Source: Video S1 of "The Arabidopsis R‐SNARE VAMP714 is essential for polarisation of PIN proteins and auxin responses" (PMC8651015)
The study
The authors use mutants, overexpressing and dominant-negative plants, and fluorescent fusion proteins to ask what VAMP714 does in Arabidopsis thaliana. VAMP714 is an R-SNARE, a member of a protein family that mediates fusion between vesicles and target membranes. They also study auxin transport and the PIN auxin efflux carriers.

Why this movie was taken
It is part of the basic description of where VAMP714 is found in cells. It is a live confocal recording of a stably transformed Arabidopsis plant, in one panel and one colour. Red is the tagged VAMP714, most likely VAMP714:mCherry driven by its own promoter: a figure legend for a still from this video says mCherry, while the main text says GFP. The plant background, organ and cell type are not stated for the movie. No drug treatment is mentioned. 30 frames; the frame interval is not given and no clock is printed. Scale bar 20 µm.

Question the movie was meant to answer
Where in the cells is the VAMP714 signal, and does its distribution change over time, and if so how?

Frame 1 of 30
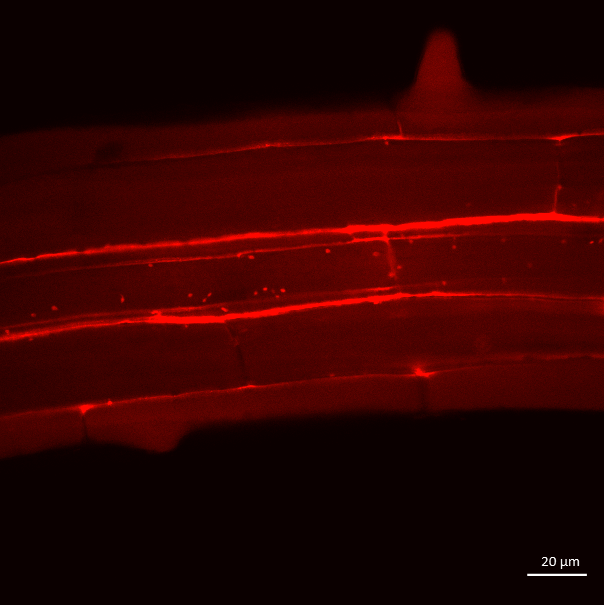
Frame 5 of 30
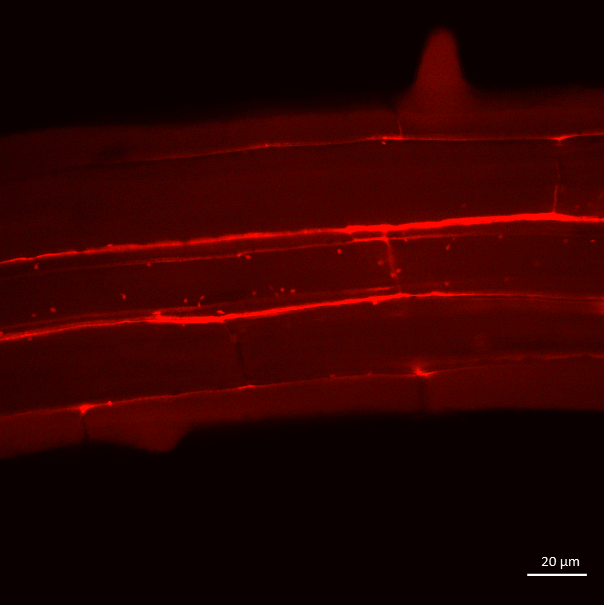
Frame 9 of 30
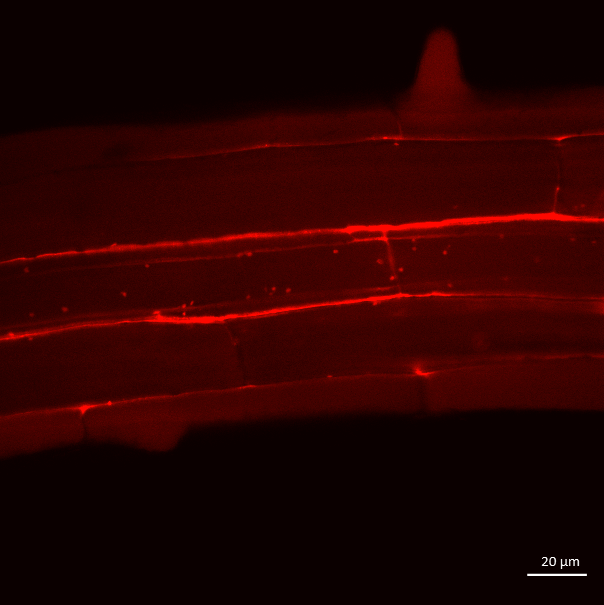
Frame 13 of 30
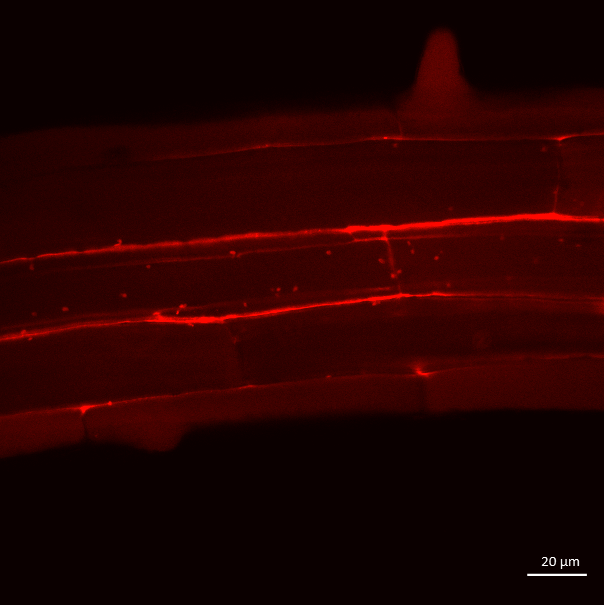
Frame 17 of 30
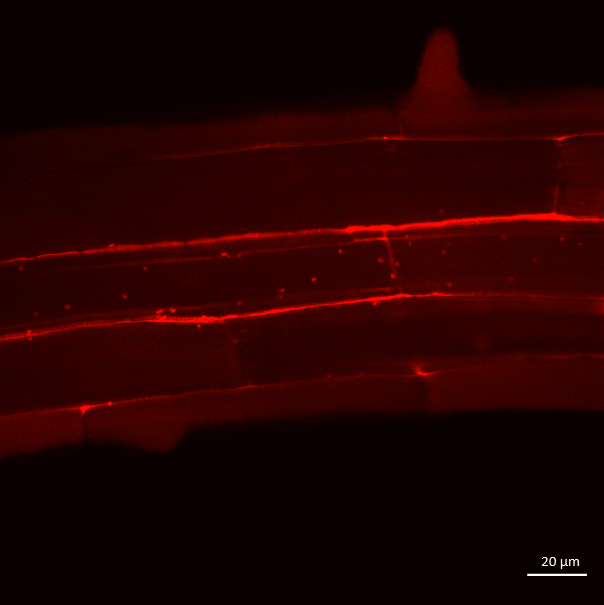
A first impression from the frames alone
Diffuse signal fades as discrete cell-wide pools, and cells with more of their length in the scan seem to fade more. Seen: cells that start at similar brightness on the two sides of an end wall separate into steps. The upper file becomes very dark while the short piece of cell beyond its end wall hardly changes (earlier notes: about 70% versus 10% loss). In the lower file the end wall starts as a dark line between similar cells and ends as a step, with the longer visible cell darker. The middle file shows the same trend. Within a cell the fading looks fairly even. Inference: each cell has one well-mixed soluble fluorescent pool, probably in the vacuole, that is refilled from the unscanned part of the cell and exchanges little across walls on this time scale. In effect the movie is an unplanned whole-cell bleaching experiment. It also bears on the localisation question, because much of the diffuse signal may not be intact VAMP714 fusion. Cell-specific autofluorescence or a different fluorophore state remains possible.

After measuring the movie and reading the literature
Root cells fade as separate pools
During about ten minutes of imaging one root, the haze inside each cell faded to its own level, with a sharp step at five of six end walls, and cells with only a short piece in view faded least, which fits a separate pool of freely moving dye in each cell (perhaps in its vacuole) that is topped up from outside the picture.

Mature plant cells are mostly vacuole. If a laser repeatedly scans part of such a cell, dye dissolved in it should fade as a unit, and more slowly when much of the cell lies outside the field. This movie of one root-like organ expressing VAMP714:mCherry resembles that experiment, done by accident.

What cannot be tested comes first. No untagged plant, vacuole marker, half-cell bleach or whole-cell view exists here, and true cell lengths are unknown. One prediction failed: the only cell with both ends in view should fade fastest, yet it keeps 0.47 while partly visible cortical cells keep 0.35.

The observation itself holds. Over 30 frames (10 minutes), five of six end walls develop a step with the longer visible cell darker; the upper epidermal wall does not (0.53 versus 0.54). A cell visible over 184 um falls to 0.36, while the 14 um stub beyond its end wall keeps 0.89. Across 11 cell segments, rate ranks with visible length (0.91) and not with starting brightness.

Longer pieces also lie nearer the frame centre, so I compared cells in the same columns. At both edges the shortest pieces keep most: 0.93 down to 0.43 on the left, 0.92 down to 0.42 on the right, five cells each. The wall beside the right stub still loses about a third of its signal. Illumination alone therefore fails, though it may contribute.

Refill from the unscanned part is the best explanation, at about 68%. In a bleaching-diffusion model, immobile dye fails at every tested rate for two of eight segments; the others depend on the assumed rate or cannot decide. One stub would have to be several times longer than its whole neighbour. Signal rises toward the open frame edge in seven of ten cells but is reversed in three epidermal ones. Differences in bleaching between cells remain a serious rival.

That the pool is vacuolar is inferred from one nucleus-like dark patch and dark layers at end walls. Whether it is mCherry is unresolved. The fusion's anchor lies near its C-terminus, and mCherry can be cut free in mammalian lysosomes, but diffusible autofluorescence would behave alike.

The paper's Fig. 4h displays the pattern as cell-by-cell colour, without comment. Published vacuole FRAP already treats differentiated root cells as connected and neighbours as separate. What remains is a caution: cell-to-cell differences late in this movie should not be read as VAMP714 redistribution.

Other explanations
(1) Uneven illumination alone: distance from centre does correlate with rate (-0.83), but cells in the same columns differ by 0.92 vs 0.42 and steps fall at walls. About 4% alone; likely modulates rates, and distance keeps a weak partial effect (-0.42, p 0.20).
(2) Cell-specific bleaching rate (pH, fluorophore state, metabolites) with no refill: predicts steps and even fading, and fits the whole cell's slow fading; does not predict the length order. Untested without an untagged control. About 23% as main cause.
(3) VAMP714 moving from haze to vesicles or membrane: does not predict length order; unsaturated peripheral signal also falls, to about 0.40-0.76. Under 3%.
(4) Cytosolic rather than vacuolar pool: disfavoured by the dark patch and dark end-wall layers. About 18%.
(5) Diffusible autofluorescence instead of mCherry: behaves alike, and the high fitted mobility of Lep_L would suit a small molecule, though it sits at the grid limit. About 50% for the identity of the haze.

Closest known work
Nearest opened: PMC11635288, Arabidopsis root vacuole FRAP with BCECF and spL-RFP; differentiation-zone cells are the connected control and neighbouring vacuoles the disconnected control. Same: one shared lumen per cell, none between neighbours. Different: deliberate local bleaching, known lumen markers, seconds. Left as new: only that ordinary time-lapse of VAMP714:mCherry produces cell-level differences ordered by visible length, in one root.
PMC3931630 (opened): mCherry cleaved from a fusion in mammalian lysosomes. PMC3534617 (opened): RFP membrane reporters carrying ubiquitin reach the vacuole lumen in tobacco; different protein, no bleaching.
PMC3557157, PMC5780497, PMC3415426 (abstracts only): FLIP analysis of mobile pools and bleaching during acquisition; same principle, not plant vacuoles.
PMC2151705 (Hunter 2007, single vacuolar compartment): could not be opened.

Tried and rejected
Uneven illumination as sole cause: rejected by position matching, although the confound is real. Starting brightness: rho 0.27. Black-level error: order kept at 5 walls; the upper epidermal pair has no order. Bright walls as bleaching reference: W2 and W3 mostly saturated, so only unsaturated stretches used; wall-minus-base values noisy, 0.19-1.25. Proportionality of rate to length: fails in detail (Lcx_R fades slightly faster than the longer Ucx_L and Mid_L; the whole cell is too slow; the short stubs too slow). Edge gradients as proof of refill: 7 of 10, with 3 reversed. Diffusion fits: decisive for 2 of 8 segments only. Literature searches for bleaching-revealed pools or a vacuolar VAMP714 tag: no match found.

